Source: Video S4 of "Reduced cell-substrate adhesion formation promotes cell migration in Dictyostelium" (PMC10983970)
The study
The authors examine PaxillinB, the Dictyostelium homologue of the focal adhesion scaffold protein Paxillin, and test what it does in cell-substrate adhesion and single-cell migration of this amoeba.

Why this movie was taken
It is part of the basic description of where PaxillinB is found relative to homologues of other focal adhesion proteins. The legend gives paxB- (PaxillinB knockout) cells expressing GFP:TalinB, a Talin homologue, and mScarlet:PaxillinB. Left panel: GFP:TalB, grey. Middle: mScarlet:paxB, grey. Right: merge, TalinB green and PaxillinB magenta, overlap pale to white. Spinning disc confocal; cells starved for about 4 h in development buffer, on a glass-bottom dish. No drug or chemoattractant is mentioned. Scale bar 10 µm. The legend states one image every 5 s for 10 min, played at 10 fps; no clock is printed, and only about 61 of the 118 frames are distinct, so the real interval per frame is unsure.

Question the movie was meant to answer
Where are TalinB and PaxillinB in a migrating cell, and how do their distributions compare over time?

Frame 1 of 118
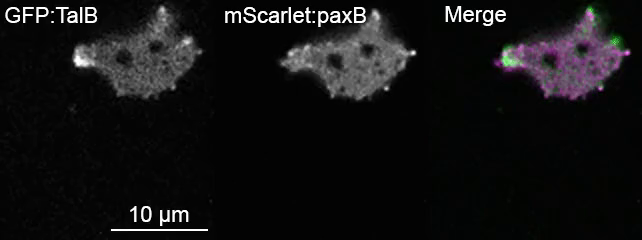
This is a single starved Dictyostelium amoeba that crawls by pushing out actin-filled pseudopods, gripping the glass briefly and releasing. Dictyostelium lacks classical integrins but has integrin-β-like Sib proteins, and the first talin homologue, talin A, couples SibA to F-actin [PMC12686525]; whether TalinB does the same is less clear. In animal cells paxillin is a scaffold recruited to such sites. TalinB is known from other work to gather with actin in pseudopodia and at the leading edge [PMC6449030], whereas PaxillinB has been reported in ventral adhesion foci [PMC11720917]. Because the cell lacks endogenous PaxillinB, mScarlet:PaxillinB is its only source of the protein, and the movie asks whether the two proteins share structures as the cell moves.

The cell is already spread and irregular, with several projections. TalinB is strongly concentrated in the tip of one blunt projection and more weakly in two others on the far side, probably sites of active actin assembly. PaxillinB is more evenly cytoplasmic, with small bright puncta along the margin, including one at a pointed corner where TalinB is weak. Both are excluded from round compartments, probably vacuoles. At the blunt tip PaxillinB extends slightly beyond the TalinB, although sequential channel capture could create that offset. One frame cannot show which projection leads, or whether the PaxillinB puncta are adhesions.

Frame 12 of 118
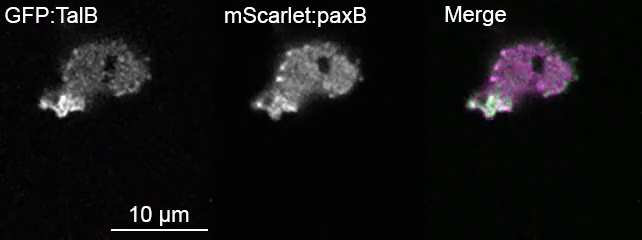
The amoeba changes direction: it abandons its first TalinB-rich tip, withdraws its far side by about 4 µm, so that its footprint in the focal plane shrinks by about a quarter, and then sends a new pseudopod out obliquely from the same end. TalinB narrows to a small patch at the old tip and mostly fades. The new protrusion first appears as a faint haze, perhaps still above the glass, then becomes a sharp, ruffled lobe strongly enriched in TalinB. PaxillinB also accumulates there, overlapping only partly, so the two proteins share the active front, where actin is probably assembling.

Behind it, PaxillinB puncta line the margin where TalinB is weak. Several hold their positions over successive frames, and one persists where the old tip's TalinB faded. On the trailing side, a punctum stays in place as the cell edge withdraws and is left outside; its PaxillinB dims first, leaving a faint TalinB spot, and then both vanish. Staying fixed while the cell moves strengthens the case that these are substrate attachments, though marginal retraction fibres could look similar.

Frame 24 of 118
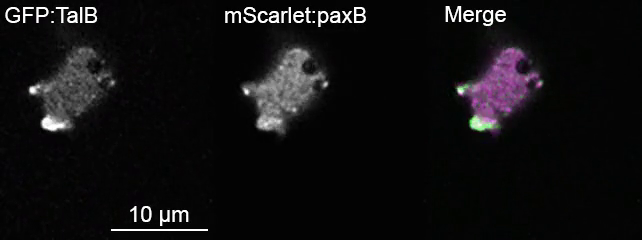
The amoeba rebuilds its front as two competing protrusions while the opposite end withdraws by about 3 µm. TalinB in one part of the ruffled lobe first reorganises into a ring about 2 µm across around a dim centre, with PaxillinB weaker on it; in feeding cells, such TalinB cups are typical of macropinocytic crowns [PMC6449030], but a pseudopod cut in cross-section could look the same. The ring opens into an arc and flattens to a band. A second TalinB band forms separately from the rest of the lobe, and later curls around a dim centre in its turn before filling in. By now the first band has become a narrow projection whose tip holds both proteins, the second a blunt lobe where TalinB clearly dominates. TalinB probably follows the rapidly rearranging actin cortex, with PaxillinB joining to varying degrees.

PaxillinB behaves differently behind the front. The row of puncta along one flank disappears as that margin reshapes, but a punctum near the blunt lobe, with little TalinB, stays almost fixed for most of the interval, then weakens. Another marks a pointed corner of the withdrawing end, consistent with a lingering attachment, though no force or adhesion is measured.

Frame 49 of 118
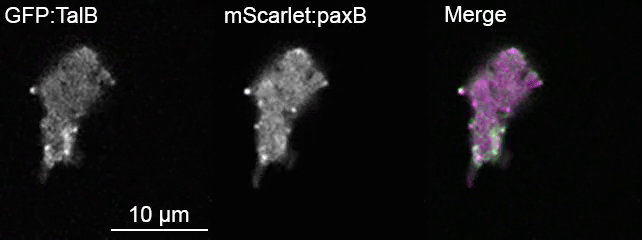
The amoeba commits to the blunt lobe, driving it out about 5 µm as a tapered pseudopod while its opposite end hardly moves, so the cell stretches more than it travels. TalinB first fills this protrusion, then splits into side bulges and fades to flank patches as its broad part stops advancing, consistent with local actin activity declining. Only the thin tip keeps extending, at about 1 µm per image. PaxillinB reaches further into that tip, where TalinB is weak; this may be little more than cytoplasm entering, as PaxillinB seems to be captured slightly after TalinB.

The competing narrow projection stops growing and loses its broad TalinB signal, leaving a compact spot that keeps its position and contains both proteins (marked by the authors' arrowhead while a single image is held). This is the best candidate yet for a shared adhesion, although TalinB dims there before brightening again. PaxillinB also remains as a punctum where one TalinB bulge fades. The TalinB-poor punctum on the other flank, weaker at the end of the last interval, is still there, so PaxillinB spots can outlast TalinB enrichment. These fixed spots probably anchor the stretched cell, but attachment is not measured.

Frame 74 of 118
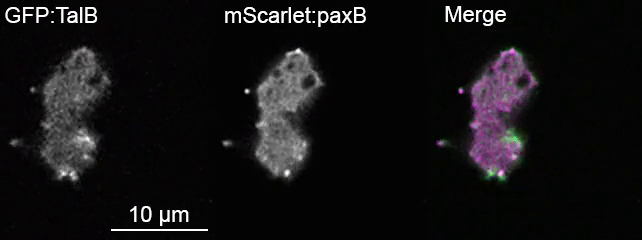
The amoeba turns its tapered pseudopod into a broad lobe, after its thin tip has pushed less than 1 µm further, while the rear stays put, leaving a dumbbell-shaped cell with a narrow waist. TalinB first brightens in an irregular, partly ring-like patch on the lobe's inner flank and in smaller patches at its end, then dims to an arc as spreading slows, probably following local actin activity.

The old pseudopod tip narrows into a thin, filopodium-like process and swings sideways; it drops out of the plane, and a similar process carrying both proteins near its tip then appears to one side, probably the same one. A moving tip enriched in both proteins need not be attached. Its angle differs between the two channels within one frame, so TalinB and PaxillinB were not captured at the same instant.

A short spike at the lobe's end contains both proteins (the authors' arrowhead, on a held image). Its PaxillinB punctum stays fixed as TalinB rearranges around it and the lobe margin fills in, as expected of a new attachment at the front. At the older isolated spot TalinB drops sharply while PaxillinB persists in place, so that site is shared only transiently.

The enlarging dark compartment at the rear may be a filling contractile vacuole.

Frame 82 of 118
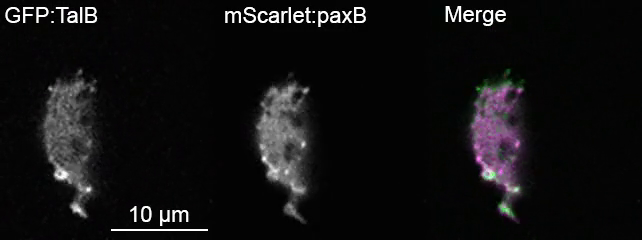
The amoeba finally shifts its body: it pulls in the rear by about 3.5 µm, fills out the waist and then pushes a narrow, bent pseudopod of about 4 µm from the front. TalinB first fades from the lobe, leaving mainly marginal spots, then returns in the new pseudopod and in a small ring beside its base, perhaps a cup-like ruffle, where PaxillinB is also present. The front thus seems to pause before a new burst of actin activity, probably while the rear contracts.

PaxillinB puncta at the lobe's end and on both flanks stay fixed as the cell moves. The front punctum is now overtaken by the pseudopod, and TalinB on one flank brightens and fades while PaxillinB remains, strengthening the adhesion reading.

At the rear, short spikes, probably retraction fibres, carry both proteins. TalinB often looks outermost there, but only while the rear is retracting, as expected if TalinB is captured a moment before PaxillinB. The old isolated PaxillinB spot disappears, probably released. The filopodium-like tip, mobile earlier, now holds its place with both proteins; PaxillinB then falls by about half while TalinB stays strong, before both vanish. TalinB can therefore also outlast PaxillinB, at least at a tip far from the cell body.

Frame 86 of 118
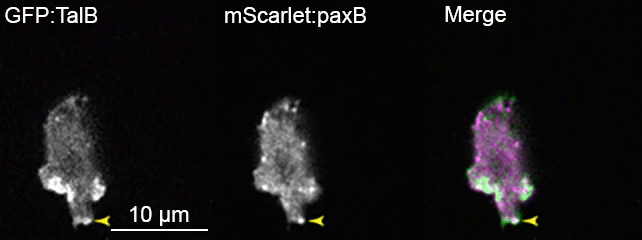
The amoeba brings its rear forward about 2 µm while the pseudopod tip barely advances; instead, its neck thickens, probably as cytoplasm fills it. TalinB fades from the pseudopod's interior and builds up on both sides of its base. The small ring swells into a bulge whose TalinB spreads as an arc toward the neck, and the opposite patch, where PaxillinB already sat, widens into a second lobe. These are probably sites of renewed actin assembly, with PaxillinB present but less enriched.

At the stalled tip, a compact PaxillinB spot becomes prominent while TalinB is still modest, then TalinB brightens there too (the authors' arrowhead). It is a candidate new front adhesion, but a one-frame lag cannot establish recruitment order when TalinB seems to be captured slightly earlier than PaxillinB.

Both flank PaxillinB puncta stay put, low in TalinB, and the punctum of the earlier lobe, now inside the cell, fades away. One rear spike holds its place as the adjoining margin withdraws, then retracts, consistent with delayed release. PaxillinB also gathers in a streak along the rear flank. TalinB appears to outline the rear margin, but this probably reflects the retraction between the two captures.

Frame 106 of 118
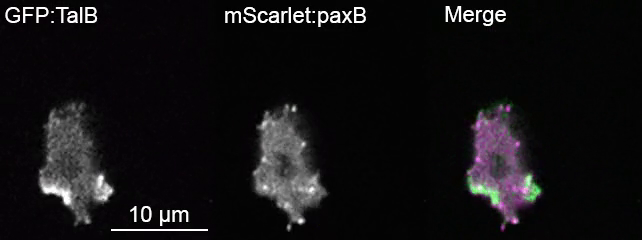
Within a single imaging step, the amoeba shifts from its narrow pseudopod to the two lobes at the pseudopod's base; the authors' long pause before it only holds one image. The pseudopod tip thins instead of advancing. One lobe pushes outward about 0.6 µm, while TalinB in the other condenses into a band along the margin, as expected if actin assembly is confined to the advancing edges. PaxillinB puncta remain inside the growing lobe as TalinB moves ahead of them.

At the pseudopod tip TalinB dims, but the marked PaxillinB spot stays in place and a second PaxillinB spot appears on a short spike beside it. This supports the candidate adhesion, although one step is too short to say how long PaxillinB outlasts TalinB.

Both flank puncta and one rear punctum also hold position while the rear margin draws in by somewhat under 1 µm, and the rear-flank PaxillinB streak weakens. A central compartment excluding both proteins becomes clearer, perhaps a filling contractile vacuole or one entering focus.

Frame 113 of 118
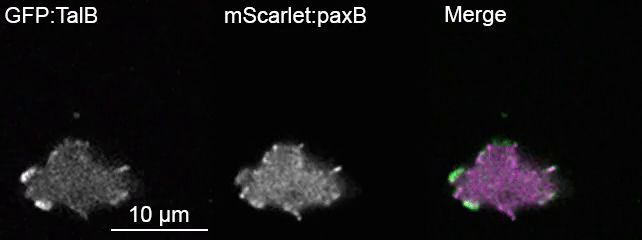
The amoeba hauls its rear forward by nearly 4 µm while its two lobes spread sideways, from about 8 to 11.5 µm across, so a long cell becomes a broad, splayed one. Rear contraction probably drives cytoplasm into the lobes as actin extends their margins. TalinB runs along those margins during spreading, then shrinks to patches. Late on, two TalinB-rich bulges stand out on one side, so protrusion is restarting there.

The opposite lobe forms a short spike containing both proteins. It holds its position while TalinB dims and PaxillinB stays bright, resembling earlier candidate adhesions. One flank PaxillinB punctum, in place for some 20 images since it appeared within a TalinB-rich patch of the earlier lobe, stays fixed until the retracting rear reaches it; it becomes the rear's corner and dims by about a third. At the old pseudopod's tip TalinB finally fades to background levels while the inner PaxillinB spot persists; the outer PaxillinB spot fades and is lost.

A faint TalinB speck without evident PaxillinB stays behind the rear, probably a detached membrane remnant. The central compartment shrinks and vanishes within two images, consistent with contractile vacuole discharge, though it may have left focus.

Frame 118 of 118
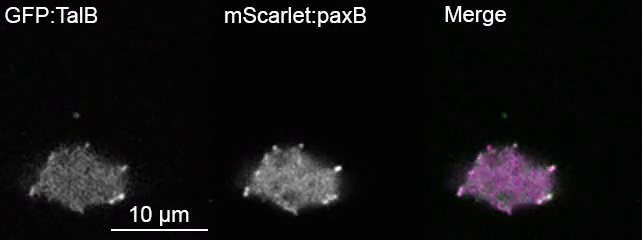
The amoeba gives up its newest protrusions and ends compact and many-cornered, held out between fixed marginal spots. One TalinB-rich bulge disappears within a frame. Its neighbour blurs to a haze and is gone three to four frames later, so the restart of protrusion I noted was abortive. A faint TalinB haze also comes and goes beyond the opposite lobe. Such blurring suggests that these protrusions lift off the glass and out of the focal plane as their actin disassembles.

PaxillinB puncta at the rear corners, on the short spike and beside the lost bulges hardly move, while the margin between them fills or straightens. With the broad TalinB patches gone, TalinB is most visible at these spots, brightening and dimming while PaxillinB remains. Both proteins also condense at the lower corner of the spiked lobe, perhaps a new attachment. The old pseudopod shortens by about 0.5 µm.

Overall, TalinB marks short-lived protrusions and, variably, the longer-lived PaxillinB puncta. These behave like adhesions, though attachment itself was not measured.

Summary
This starved amoeba crawls by extending actin-driven pseudopods and releasing its rear in steps, moving about 14 µm overall. The authors' three pauses each hold one image, leaving 61 separate images, so at the stated 5 s the movie covers about 5 min; the stated 10 min would need 10 s per image. At 5 s, the cell first turns, replacing its initial front with competing protrusions (frames 1–24, to about 1.9 min). One protrusion then elongates and broadens while the rear stays put (frames 24–74, to 2.9 min). The rear then retracts, and a narrow pseudopod extends and stalls (frames 74–86, to 3.9 min). Two side lobes take over, and the rear moves up nearly 4 µm (to frame 113, 4.6 min). The latest protrusions collapse, leaving a compact, many-cornered cell (frame 118, 5 min).

TalinB repeatedly concentrates in active protrusions and fades as they stall, probably following actin. PaxillinB remains largely cytoplasmic but forms marginal puncta that hold position while the cell moves, as expected of adhesions. Some disappear as the margin retracts.

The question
The movie answers it partly. TalinB is enriched mainly in broad patches, bands and rings at protrusions, where PaxillinB is usually less enriched (frames 1, 24, 106). PaxillinB is most distinctive in small marginal spots at the front, flanks and rear. Some contain both proteins (frames 24, 118), while flank spots can be TalinB-poor (frames 82, 106). Several spots start in TalinB-rich protrusions and later lose TalinB while PaxillinB persists (frames 24–74, 53–106, 86–113). The reverse occurs at two sites outside the cell body, where PaxillinB fades first (a left-behind punctum, to frame 9; a filopodium-like tip, to frame 79).

Recruitment order is unresolved. TalinB appears to be captured a fraction of a step before PaxillinB: it lies outside PaxillinB along the rear only while the rear retracts, and a swinging process points differently in the two channels (frame 52). TalinB outermost at the rear, or PaxillinB outermost at an advancing tip, should therefore not be read as biology. One knockout cell with tagged protein cannot establish generality, dependence or adhesion itself.

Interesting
1. PaxillinB outlasts TalinB at several fixed spots. At 5 s per image, the isolated front spot lasts about 1 min and one flank spot about 2 min, close to the mean of about 98 s reported for PaxillinB foci [PMC11720917]. TalinB may leave with local actin while PaxillinB stays on a longer-lived scaffold. I am fairly confident of the pattern here, not the mechanism. TIRF with simultaneous capture, FRAP and an actin marker would test it, as would imaging PaxillinB in talB- cells.

2. TalinB twice forms rings at the first new front and once beside the later pseudopod (frames 13–17, 21–23, 82–86). These could be macropinocytic cups, where TalinB is known in feeding cells [PMC6449030], or pseudopods cut in cross-section. Confidence is low from one plane. Fast z-stacks with fluorescent dextran and a PIP3 reporter would distinguish them.

3. A flank PaxillinB punctum stays fixed from the spreading of the earlier lobe until the retracting rear reaches it and becomes its corner (frames 53–113). Attachments may therefore persist as the body passes, delaying release. I am confident of its persistence, but load-bearing is a guess. Traction force microscopy, or interference reflection imaging with myosin II inhibition, could test whether these spots resist retraction.

